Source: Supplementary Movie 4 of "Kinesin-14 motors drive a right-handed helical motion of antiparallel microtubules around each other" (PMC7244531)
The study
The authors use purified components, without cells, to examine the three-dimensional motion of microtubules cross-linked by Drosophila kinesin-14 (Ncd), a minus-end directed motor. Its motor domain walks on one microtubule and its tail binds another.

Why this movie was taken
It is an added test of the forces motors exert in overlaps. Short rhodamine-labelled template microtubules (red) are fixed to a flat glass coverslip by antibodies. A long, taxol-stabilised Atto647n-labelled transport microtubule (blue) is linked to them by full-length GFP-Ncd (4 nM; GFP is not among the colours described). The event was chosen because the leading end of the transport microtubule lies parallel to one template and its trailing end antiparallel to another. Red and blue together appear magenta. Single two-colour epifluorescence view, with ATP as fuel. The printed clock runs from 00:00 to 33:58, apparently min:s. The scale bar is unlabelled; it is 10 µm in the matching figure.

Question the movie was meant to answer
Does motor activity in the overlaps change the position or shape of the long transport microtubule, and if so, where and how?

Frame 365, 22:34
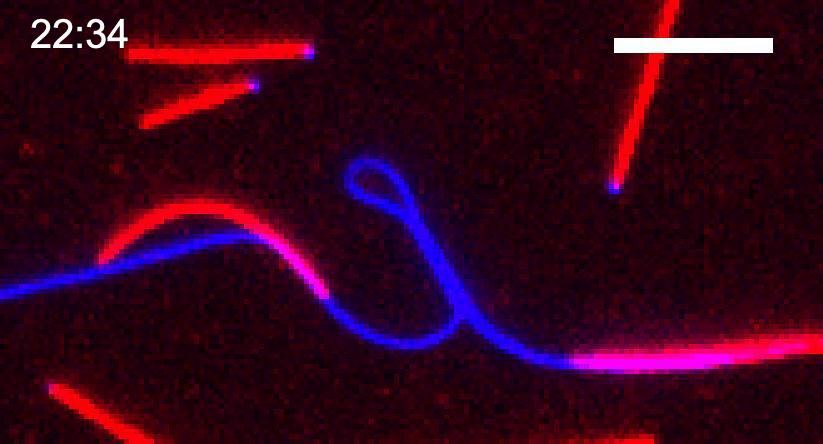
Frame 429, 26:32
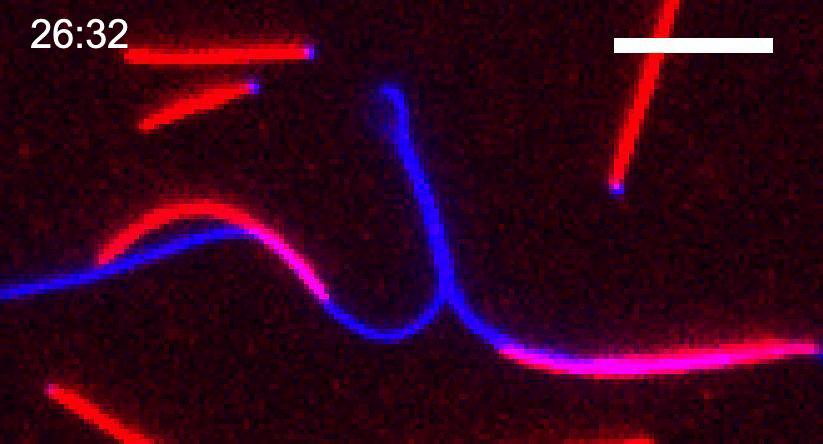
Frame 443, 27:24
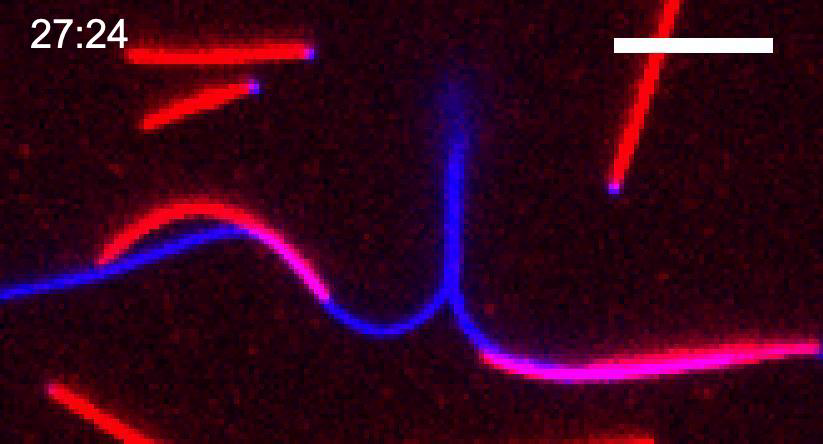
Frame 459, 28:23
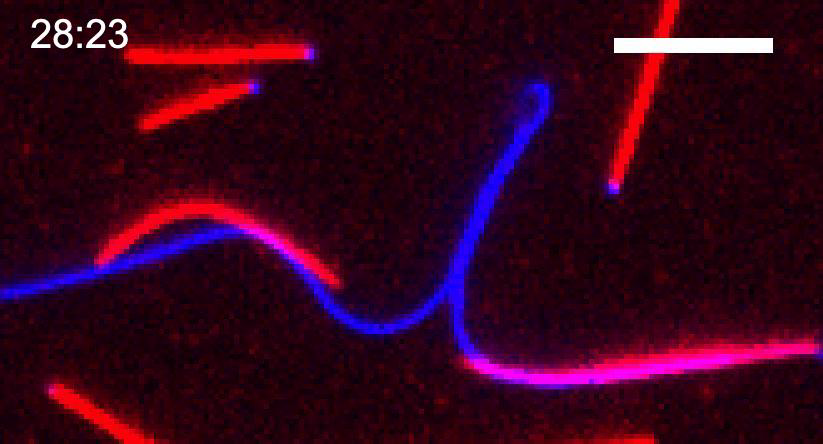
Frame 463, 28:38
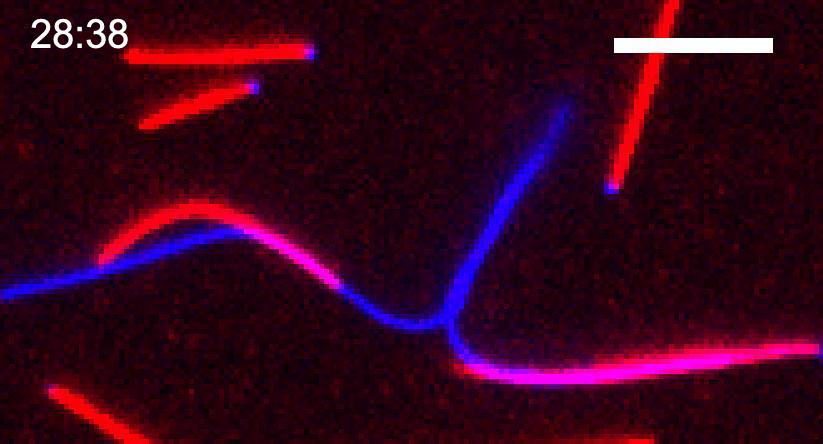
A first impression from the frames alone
The hairpin's two limbs must slide past each other, in the direction Ncd would drive: the stem may be a second, self-made sliding overlap. Seen: filament enters from the long-template side at about 20 nm/s, while the filament at the arched tip stays put and the limb between arched tip and fork changes little before the burst near 28:30. The stem grows at very roughly half the feed rate (about 11 to 13 µm from 26:32 to 28:23, about 15 to 18 µm from 28:38 to 32:59). Geometry then requires one limb to move toward the apex past a nearly stationary limb, so static cross-links cannot hold the stem. Known: a filament folded back on itself is antiparallel to itself, and a minus-end motor cross-linker moves each antiparallel filament plus-end first. If the template overlap drives the transport microtubule plus-end first, Ncd between the limbs would push the incoming limb toward the apex, which matches the required motion. Inference: the buckle may have created a new antiparallel overlap that pulls in more filament and stabilises the hairpin. The notes treated limb cross-linking only as passive holding. Torque-driven winding remains an alternative or a partner.

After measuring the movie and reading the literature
Folded microtubule's two arms slide past each other
In one filmed event, a motor-driven microtubule folds back and coils on itself while new filament enters from one side, so one arm must slip several micrometres along the other; what drives that slip was not tested, and feeding and twisting from outside the coil explain it without motors inside.

The cause of the sliding could not be tested: Ncd is not imaged, and nothing was cut or washed out. The test that would show the sliding directly, moving label inside the stem, came out weak. What follows concerns one hairpin in one movie.

A long microtubule is held near its leading end on one template and fed in by Ncd on another. It loops, folds and coils. The first reader argued that the arms must slide on each other and that Ncd between them may drive this.

Geometry supports the first part. I traced the filament from the left edge through the fork to the hairpin's far tip. If the left part is anchored, growth of that path means filament has rolled round the tip and the arms have slid by twice that amount. The path grew about 5.1 µm after 23:15, while total contour grew at 20.5 nm/s and the stem at 11.0 nm/s. Label on the left filament moved only about 0.6 µm toward the fork, leaving roughly 9 µm of sliding. It was uneven: not different from zero between about 25:40 and 28:20, equal to the full feed after 28:40. Near 28:30 the fork zipped down, adding about 1.4 µm of stem with no tip advance. Moving texture in the stem is absent early and weak late, although an injected signal was recovered.

The second part remains open. Polarity agrees: the paper draws the plus end leading, and a folded filament is antiparallel to itself. But one-sided feed forces the same motion, so direction does not discriminate. Feed was already 21-24 nm/s before any fold, so the hairpin adds no detectable speed, though template motors may clamp it. Ncd between the arms should push the anchored limb outward; its filament instead creeps toward the fork at about 1 nm/s. That creep predates the stem, so it is not a response to it. Limb A's shortening may be zipping, and the arched template's jump looks like elastic release. Neither shows tension.

Cautions: the right-hand bundle holds a second red microtubule and at least one extra blue edge moving at about 20 nm/s; the red tip stalls at the fork while feed continues; one stationary blue step is unexplained; late stem brightness suggests 1.4 rather than 2 strands.

The source paper, the nearest work I opened, reports the coil's growth and credits template-overlap torque; I found no mention of limb sliding or motors in the coil. PMC5992172, opened in passages, shows weak Ncd sliding between separate microtubules. What is left as new is a measured corollary of a published event. GFP-Ncd imaging with speckled filaments, or cutting the incoming limb, would decide.

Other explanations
1. Active self-overlap, Ncd between the limbs drawing filament in (about 0.20). For: a folded filament is antiparallel to itself; the paper draws the plus end leading, so Ncd would push the incoming limb toward the far tip; at 464-550 sliding reaches the full feed. Against: no rise in feed with the stem; the left filament is not driven outward. Neither test is decisive.
2. Static zipping without sliding as the whole story (about 0.05). For: explains frames 457-463 and fits 414-458, where sliding is not different from zero; no moving stem texture at 372-456. Against: about 5.1 µm of tip advance with about 0.6 µm of left slippage, and too little loss of A and B.
3. Measurement error from stem tilt, loop size or extra microtubules (about 0.05). For: defocus, saturation, 1.4 rather than 2 strands late, an unexplained stationary blue step about 6 µm from the right edge. Against: SL depends only on the single left filament and the tip, and blurred frames were dropped.

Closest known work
PMC7244531 (source, opened) is nearest: same event, coil growth with one-sided feed, explained by torque. Left as new: measured feed and stem growth, the inferred limb sliding and its separation from a zipping step.
PMC5992172 (opened in passages): full-length Ncd slides antiparallel microtubules, leaves parallel ones static, exerts sub-pN forces and can buckle a blocked transport microtubule (8.3 and 10 µm segments, 1.1 and 0.7 pN). Same motor, separate filaments, no folded filament in the passages read.
PMC10987665 (not opened; search abstract only): kinesin-5 moves microtubules helically around each other; different motor.
PMC6616649 and PMC6200392 (not opened; search abstracts only): PRC1/KIF4A overlaps between different microtubules.
Six searches returned no filament reported to slide on itself in a motor-made hairpin. The source says similar deformations were seen in dynein and myosin gliding assays (its refs 27, 28); I did not read those.

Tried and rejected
Automatic fork finding failed at first and was replaced by smoothed ridges. Stem texture without mean subtraction peaked at 0-8 nm/s with shuffles nearly as high in most windows. A blue-edge tracker locked onto the stationary step near x 728, so its later speeds were discarded; a line fit gave 20 nm/s overall, 22 and 17 in the two halves. Short-lag texture on the left filament looked stationary; long lags showed the creep. Chained shifts before frame 200 have low correlations and are unused. On rechecking, I withdrew the arched-tip displacement and limb A's shortening as evidence of tension.

